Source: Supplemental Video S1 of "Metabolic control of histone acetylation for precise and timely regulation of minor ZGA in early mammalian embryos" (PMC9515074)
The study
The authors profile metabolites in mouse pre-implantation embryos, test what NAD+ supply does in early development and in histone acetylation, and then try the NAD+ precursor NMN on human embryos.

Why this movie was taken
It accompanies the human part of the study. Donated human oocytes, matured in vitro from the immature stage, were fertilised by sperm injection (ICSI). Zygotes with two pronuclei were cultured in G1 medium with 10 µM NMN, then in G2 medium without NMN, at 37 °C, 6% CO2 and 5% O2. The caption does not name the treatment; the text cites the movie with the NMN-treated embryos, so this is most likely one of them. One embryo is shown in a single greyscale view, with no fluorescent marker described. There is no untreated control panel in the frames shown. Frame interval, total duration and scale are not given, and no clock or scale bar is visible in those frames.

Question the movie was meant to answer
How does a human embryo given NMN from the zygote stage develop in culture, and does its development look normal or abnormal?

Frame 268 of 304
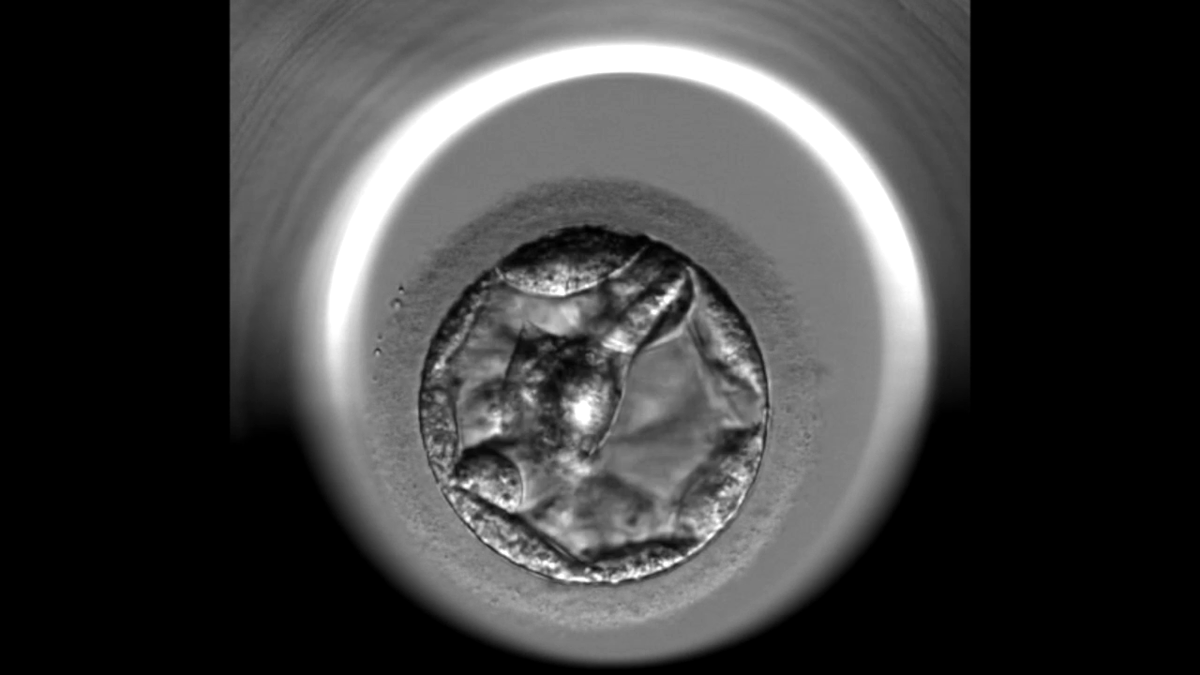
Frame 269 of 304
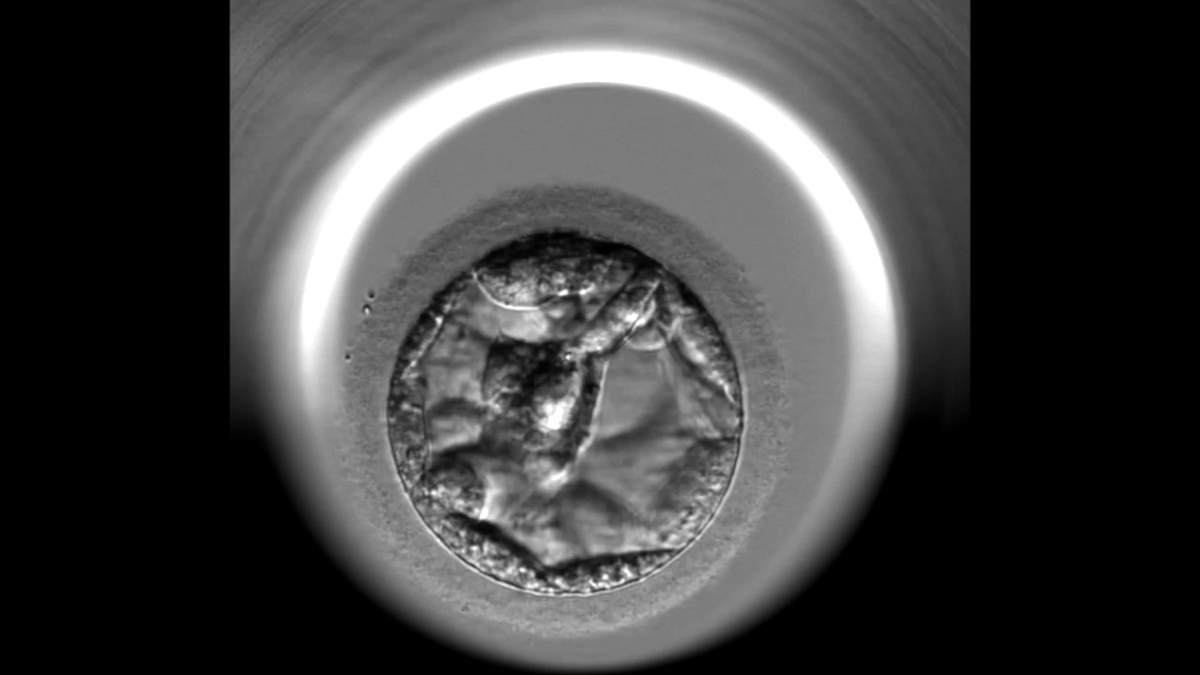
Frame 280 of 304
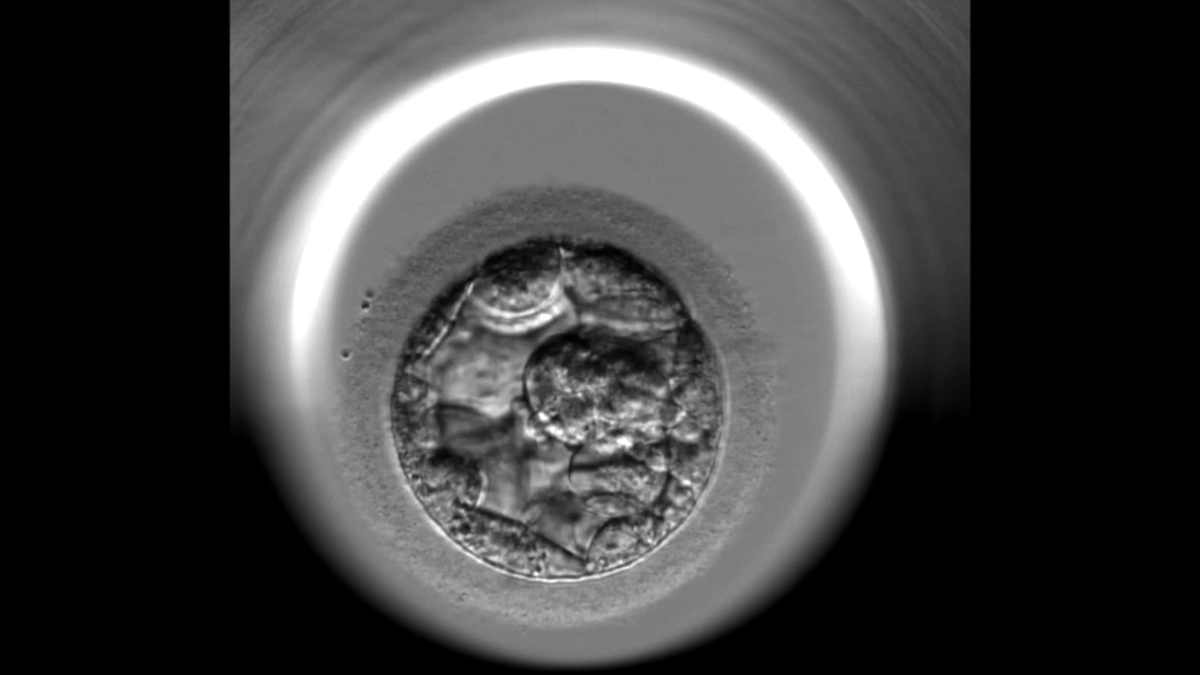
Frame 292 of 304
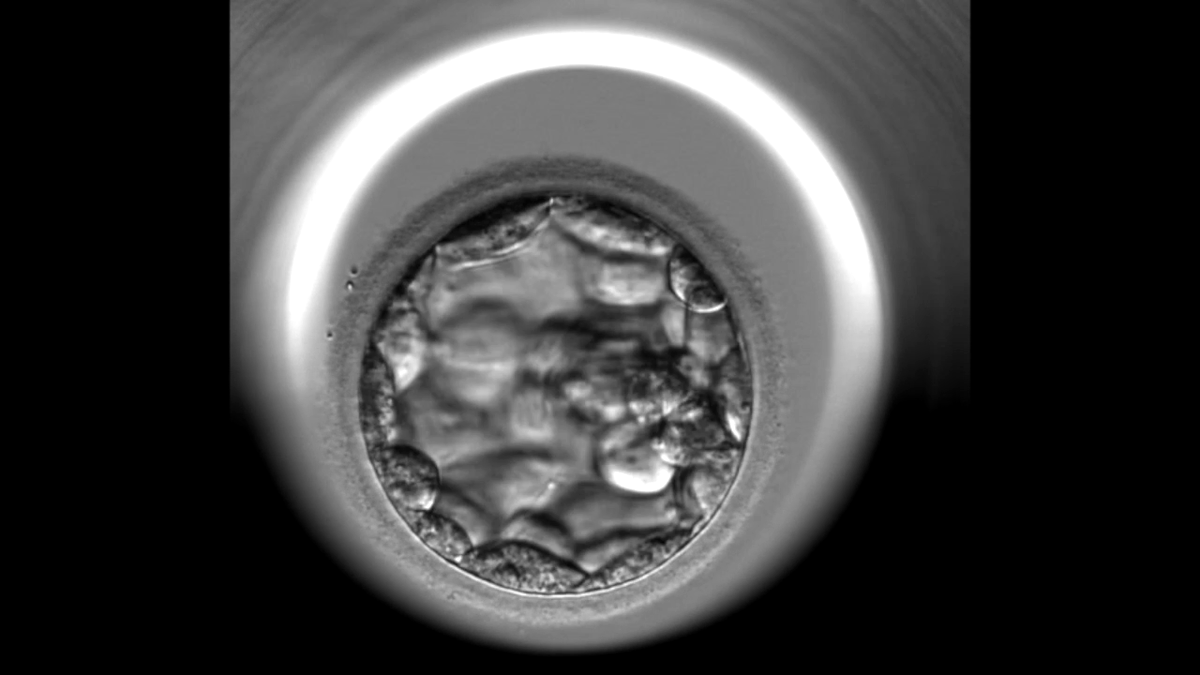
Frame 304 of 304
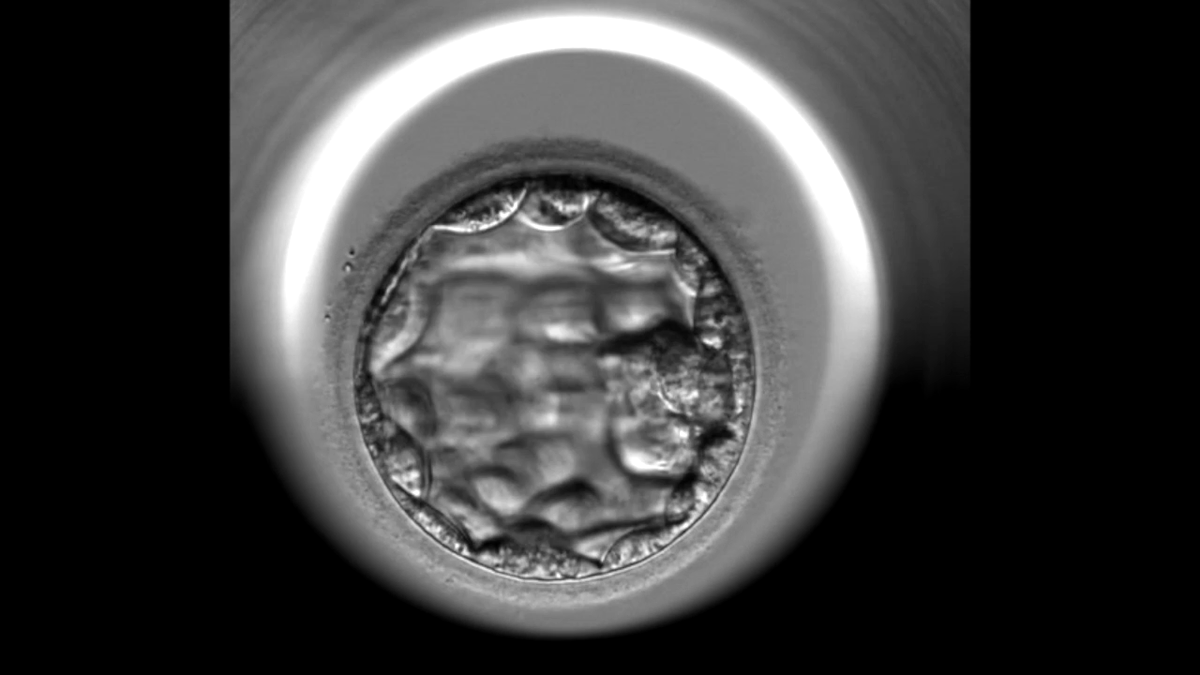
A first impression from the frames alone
The inner mass changes sides across the blastocyst collapse, so the final embryonic pole lies where the cavity had been. Seen: before the collapse (268-269) the dark cluster lies on the side away from the large cavity, held to the rim by a thick strand. After it (278-280) a broad mass lies on the former cavity side, the strand is gone, and by 304 the likely inner cell mass sits against that same wall. Known: the inner cell mass position defines the embryonic-abembryonic axis, usually taken as stable once the cavity forms. Inference: the collapse may have carried the cluster across, perhaps with the strand as a leash, and refilling then opened the cavity on the other side. Alternatively, the final mass may consist largely of wall cells thrown inward, with the first cluster dispersed, which would bear on where inner cells come from. A roll of the embryo, or overlap in depth, could also mimic the change.

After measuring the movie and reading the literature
Inner cell clump changes sides as embryo refills
In the one human embryo filmed, the clump of cells seen inside lay left of centre before the fluid cavity collapsed and against the right wall after it refilled, but whether it is the same clump, and what moved it, could not be tested.

Three tests that a mechanism needs could not be run: following labelled cells through the collapse, seeing depth, and comparing with other embryos. What follows rests on one embryo, two collapses and one focal plane.

A blastocyst is a fluid-filled ball with a clump of inner cells on one side, which marks the embryonic pole. Here the visible clump changed sides, after one of the two collapses. At frames 259-262 it abuts the left wall and the cavity is on the right. By 294 it lies on the right and the largest clear space is left and central: smooth fractions go from 0.06 left and 0.31 right (268) to 0.50 and 0.25, and the texture centroid from -0.12 (262) to +0.26 (294) embryo radii. The jump at 268-269 is only a field shift.

The timing differs from the first reader's idea. A gap to the left wall had opened before the collapse, and the mass was near the centre by 271. In the collapse the right wall came in 36 px and the left 9, so mainly the wall came to the mass. The shift to the right came during refilling.

One reading is that mass and wall stuck together and refilling drew them out. The numbers fit this only in part. Between 278 and 294 the mass edge moved about 86 px in the image while the wall moved about 39, and the edge first went slightly left, from 116 to 100 px. Narrowing of the mass, a change of focus or added cells must contribute. Adhesion is inferred, not seen.

Turning of the embryo is unlikely: fixed-circle matching found 0-2 degrees, and a 12-degree test was read as 13, though correlations were low. A cruder method gave large outliers, mostly not retested. The second collapse was also uneven but brought no switch.

The identity of the clump is the weak point. Tracking failed through the collapse, and at least one later cell may come from the collapsed wall.

The source paper, in the passages read, calls development normal; Fig. 7d shows only the late arrangement. The nearest opened paper reports, in two mouse blastocysts, inner cells on the wall opposite the hatching site after collapse and re-expansion. Human reports describe splitting by collapse; the original time-lapse papers were not available. What remains is one human example, apparently unsplit and inside an intact zona.

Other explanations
1. Replacement or mixing: the later mass consists largely of cells thrown in from the collapsed wall (about 30%; partial mixing quite likely). For: compact cluster before, broader many-celled mass at 276-280; a bright round cell of the later mass traces back, at low confidence (0.39-0.84), to the lower right of the collapsed mass; cluster tracking does not follow the mass to the right. Against: a continuous central texture in the kymograph. The movie cannot separate this from carriage of the same cells.

2. Depth overlap: the true inner cell mass was out of focus throughout and came into view (about 15%). For: one plane; the mass edge moves more than the wall, as a focus change could give. Against: the right was the smoothest region at 268 (0.31).

3. Whole-embryo roll (about 5%). Against: rim matching, wall landmark, control rotation. Correlations are low and out-of-plane tilt is not excluded.

4. Strand as leash: a possible contributor within the first explanation, not separately tested. For: it ran to the upper right, where the wall peeled. Against: the mass ended at the mid-right wall and the strand is lost in the collapse.

5. Splice or field artefact: rejected; the 268-269 jump is a field shift and the side change is gradual.

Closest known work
Nearest opened paper: PMC5383253 (passages read), mouse '8'-shaped hatching blastocysts. In two blastocysts with collapse of the outside part, Oct3/4-positive cells were attached to the trophectoderm opposite the hatching site after re-expansion. It also says collapse has been reported to potentially produce identical twins through ectopic adhesion of the inner cell mass. Same: collapse, then inner cells on another wall after refilling. Left as new: a human embryo, inside an intact zona, with an apparently unsplit mass, in one unlabelled example.

Others opened (passages):
- PMC11532623: review; collapse and re-expansion can separate the human inner cell mass. Splitting, not a side change.
- PMC4682124: two inner cell masses in one human blastocyst; cites Payne 2007 for splitting after collapse. No movie of a side change.
- PMC10366360: strings in 81% of human blastocysts; cites Ebner 2020 linking strings and collapse.
- PMC6993169, PMC9366165: collapse or strings against outcome; no side change in the passages read.
Not opened: Payne 2007, Mio and Maeda 2008 and Togashi 2015 (PMC4491087, not in the collection). Any of these may already show the same event, so novelty is not secure.

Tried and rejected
- Collapse itself throws the cluster across: not supported; the centroid stays within -0.01 to +0.05 at 271-276 and moves in refilling.
- Pure dragging by the wall: not supported; edge and wall do not move by the same amount, and the edge first moves left.
- Roll: no turn found with fixed circles; the cruder outline method gave large outliers, of which only one pair was retested.
- Template tracking of the cluster for identity: failed.
- Switch at every collapse: rejected, 1 of 2.
- NMN as the cause: no control movie, untestable.

